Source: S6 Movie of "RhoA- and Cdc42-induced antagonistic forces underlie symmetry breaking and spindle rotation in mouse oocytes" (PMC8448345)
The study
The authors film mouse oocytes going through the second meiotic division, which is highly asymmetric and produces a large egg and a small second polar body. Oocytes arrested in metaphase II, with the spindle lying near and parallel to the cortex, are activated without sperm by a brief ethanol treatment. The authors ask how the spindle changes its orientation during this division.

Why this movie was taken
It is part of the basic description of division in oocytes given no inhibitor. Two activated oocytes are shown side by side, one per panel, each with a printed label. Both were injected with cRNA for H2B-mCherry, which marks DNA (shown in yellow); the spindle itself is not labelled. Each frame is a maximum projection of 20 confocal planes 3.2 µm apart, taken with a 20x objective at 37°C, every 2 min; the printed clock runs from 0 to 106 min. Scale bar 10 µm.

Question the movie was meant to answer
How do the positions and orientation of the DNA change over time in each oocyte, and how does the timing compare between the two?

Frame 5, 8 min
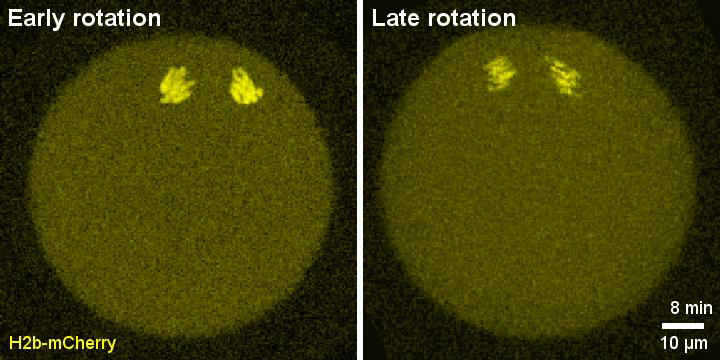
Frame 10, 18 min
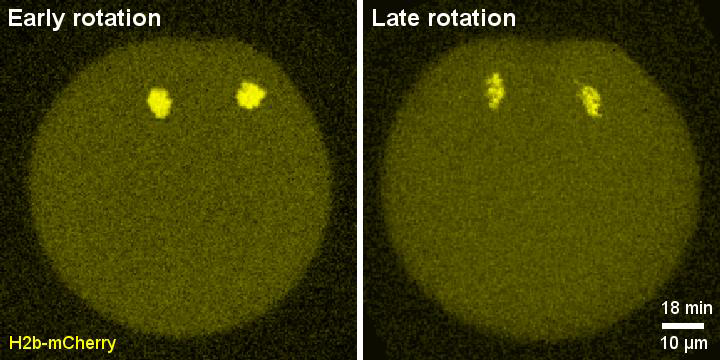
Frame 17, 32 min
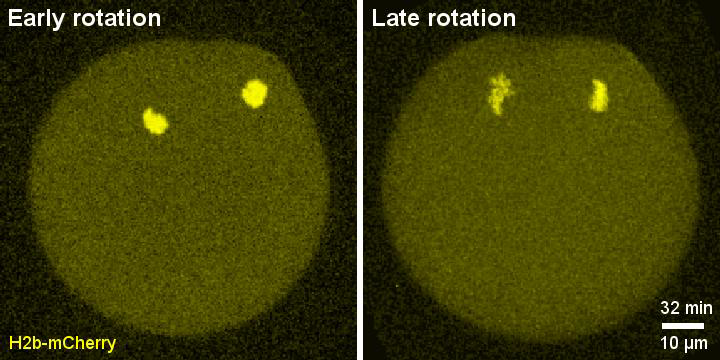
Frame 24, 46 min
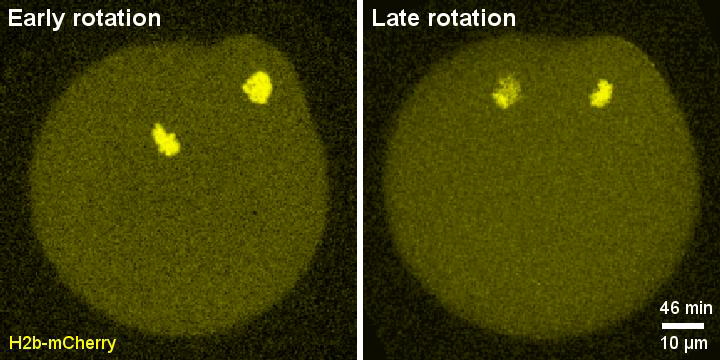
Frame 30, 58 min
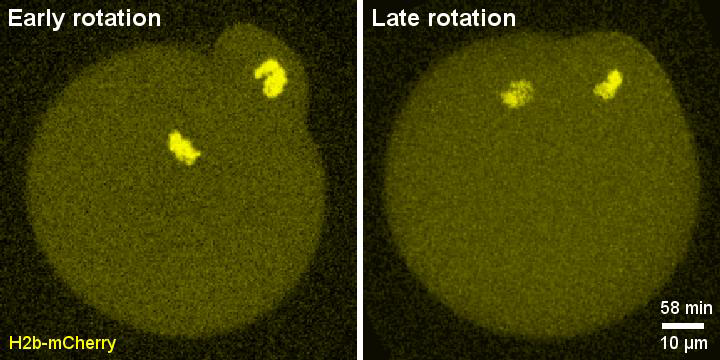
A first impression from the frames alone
The polar-body side swaps after anaphase separation, so the projected initial tilt does not fix fate. Frames show that at about 18-26 min the set that ends in the polar body is slightly deeper than its sister. It rises level near 30-32 min, becomes the outer set by about 36 min, and keeps that lead through a stall to about 50 min. The cortex above it swells slightly while its sister's shoulder recedes. Inference: both sets may compete for the polar-body site, with a small reversible lead later amplified, rather than a readout of starting tilt. The early oocyte, which keeps its starting tilt direction, would then be the case where competition is already biased. Tilt hidden in depth could fake the swap.

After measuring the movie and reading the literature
Egg's polar-body chromosome set starts slightly deeper
In one of two mouse eggs filmed, the chromosome set that ends up in the polar body looks slightly deeper than its sister at first and overtakes it after about half an hour; the source paper's own data already show that a starting asymmetry only biases which set is expelled.

When a mouse egg completes meiosis II, one of two chromatid sets is pushed into the polar body. The first reader noticed that in the slow oocyte of S6 the eventual polar-body set begins slightly deeper than its sister and later overtakes it, and proposed reversible competition. The deciding test, each set's 3D distance to the cortex, cannot be run on these projections.

The projected swap is there in one of the two oocytes. Measured against the oocyte's own centre, the slow spindle tilts the 'wrong' way by about 16 degrees in the first frame, decays to 3 degrees by 20-24 min, crosses zero at about 29 min and holds at 8-9 degrees from 36 to 48 min before rotating. Six segmentation settings agree, and edge distance also reverses at about 30 min. The fast oocyte tilts the final way from the start. Two parts of the description fail: the wrong tilt is greatest at the start, not at 18-26 min, and the lead during the stall exists for tilt and centre distance but not for edge distance, which flips back by up to 0.6 um, nor for image height. The cortex above the winning set swells as its sister's recedes, with or after the swap, and this difference grows during the stall.

Depth is the chief doubt: the slow spindle looks foreshortened during the stall. In S5, the authors' printed 3D angles lie beyond 90 degrees and then cross in three of three oocytes, one of them only for its first two tracked frames. This does not prove cortex-distance swaps: in Fig 4C the angle exceeds 90 degrees while the winning set is already nearer the cortex, and the 61 um stack is thinner than the oocyte. Two controls in S7 and S10 are too near zero to count.

The source paper largely contains the conclusion. Of 70 oocytes, the extruded set was nearer the cortex in the first 10 min in 76.4%; late rotators centre on equal distances, several with the opposite bias; and the model makes the parallel spindle unstable, so small differences grow. The slow oocyte's projected ratio, 0.84-0.86, lies within that plotted range. Thus 'initial tilt does not fix fate' is reported; 'small lead later amplified' is the paper's own view; 'competition' as mutual inhibition is untested here, since neither actin nor spindle is labelled.

What remains is one projected example of a lead change. Counting sign changes of the 3D in/out distance in the authors' 70 tracked oocytes would settle how common it is. Searches found no closer report.

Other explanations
1) Depth artefact: the swap is a turn of the spindle axis out of the image plane. About 30% for this oocyte. For: shortened projected separation during the stall, broad diffuse left set, maximum projection. Against: reversal on two projected measures, and angle crossings in 3D in S5.
2) Angle to the centre is not cortex proximity. Shown in Fig 4C: angle above 90 deg while dOut is less than dIn. It weakens the S5 angles as evidence of cortex-distance swaps. In Late, projected edge distance also reverses. Also, the stack spans 19 x 3.2 = 61 um while the fitted oocyte diameter is about 75 um, so the 3D centroid may be offset and angles shifted, most in S5 Expl 2 and 3 (frontal and top views); inference, not tested.
3) Whole-cell roll, drift or mis-segmentation. Under 5%: tilt is relative to the oocyte's own centre, and 6 settings and two references agree.
4) Predetermined polar-body side with a transient initial tilt from the metaphase spindle. About 10-15%; the steady decay from frame 1 would fit; not tested.
5) True competition or lateral inhibition between cortical domains: not separable here, about 15%.
These overlap and do not sum to one.

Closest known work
PMC8448345 (source; opened): nearest. Same population-level conclusion (bias, exceptions, instability and amplification). Left as new: only a projected time course of one oocyte in which the lead changes, and the remark that S5's printed angles cross 90 deg. PMC3179692 (passages opened): cap protrusion plus unilateral furrow rotate the MII spindle; no early lead or reversal in passages read. PMC5430445 (passages opened): spindles in XY oocytes wander, normal ones rotate; does not score which set leads. PMC3690527 and PMC6168559 (abstracts only): Cdc42-driven polarity, and post-anaphase protrusion in meiosis. Wang et al. 2020 (Sci Adv, cited by the source) was not returned by the searches and not read.

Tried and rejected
Image height as the measure of depth: crosses later (34-36 min) and shows no lead in the stall; the spindle is not centred over the oocyte, so centre distance, tilt and edge distance were preferred, but the disagreement is reported. Cortex bulge as the cause of the swap: not supported, bulge difference opens at or after the tilt crossing. Brightness difference as evidence of depth: not used, since it also appears in Early. S7 and S10 controls as repeats: rejected as ambiguous. S5 angles as proof of cortex-distance swaps: rejected because of Fig 4C. Identifying Late with the 0.81 point in Fig 7G: plausible, not provable. Searches found no report of set switching.

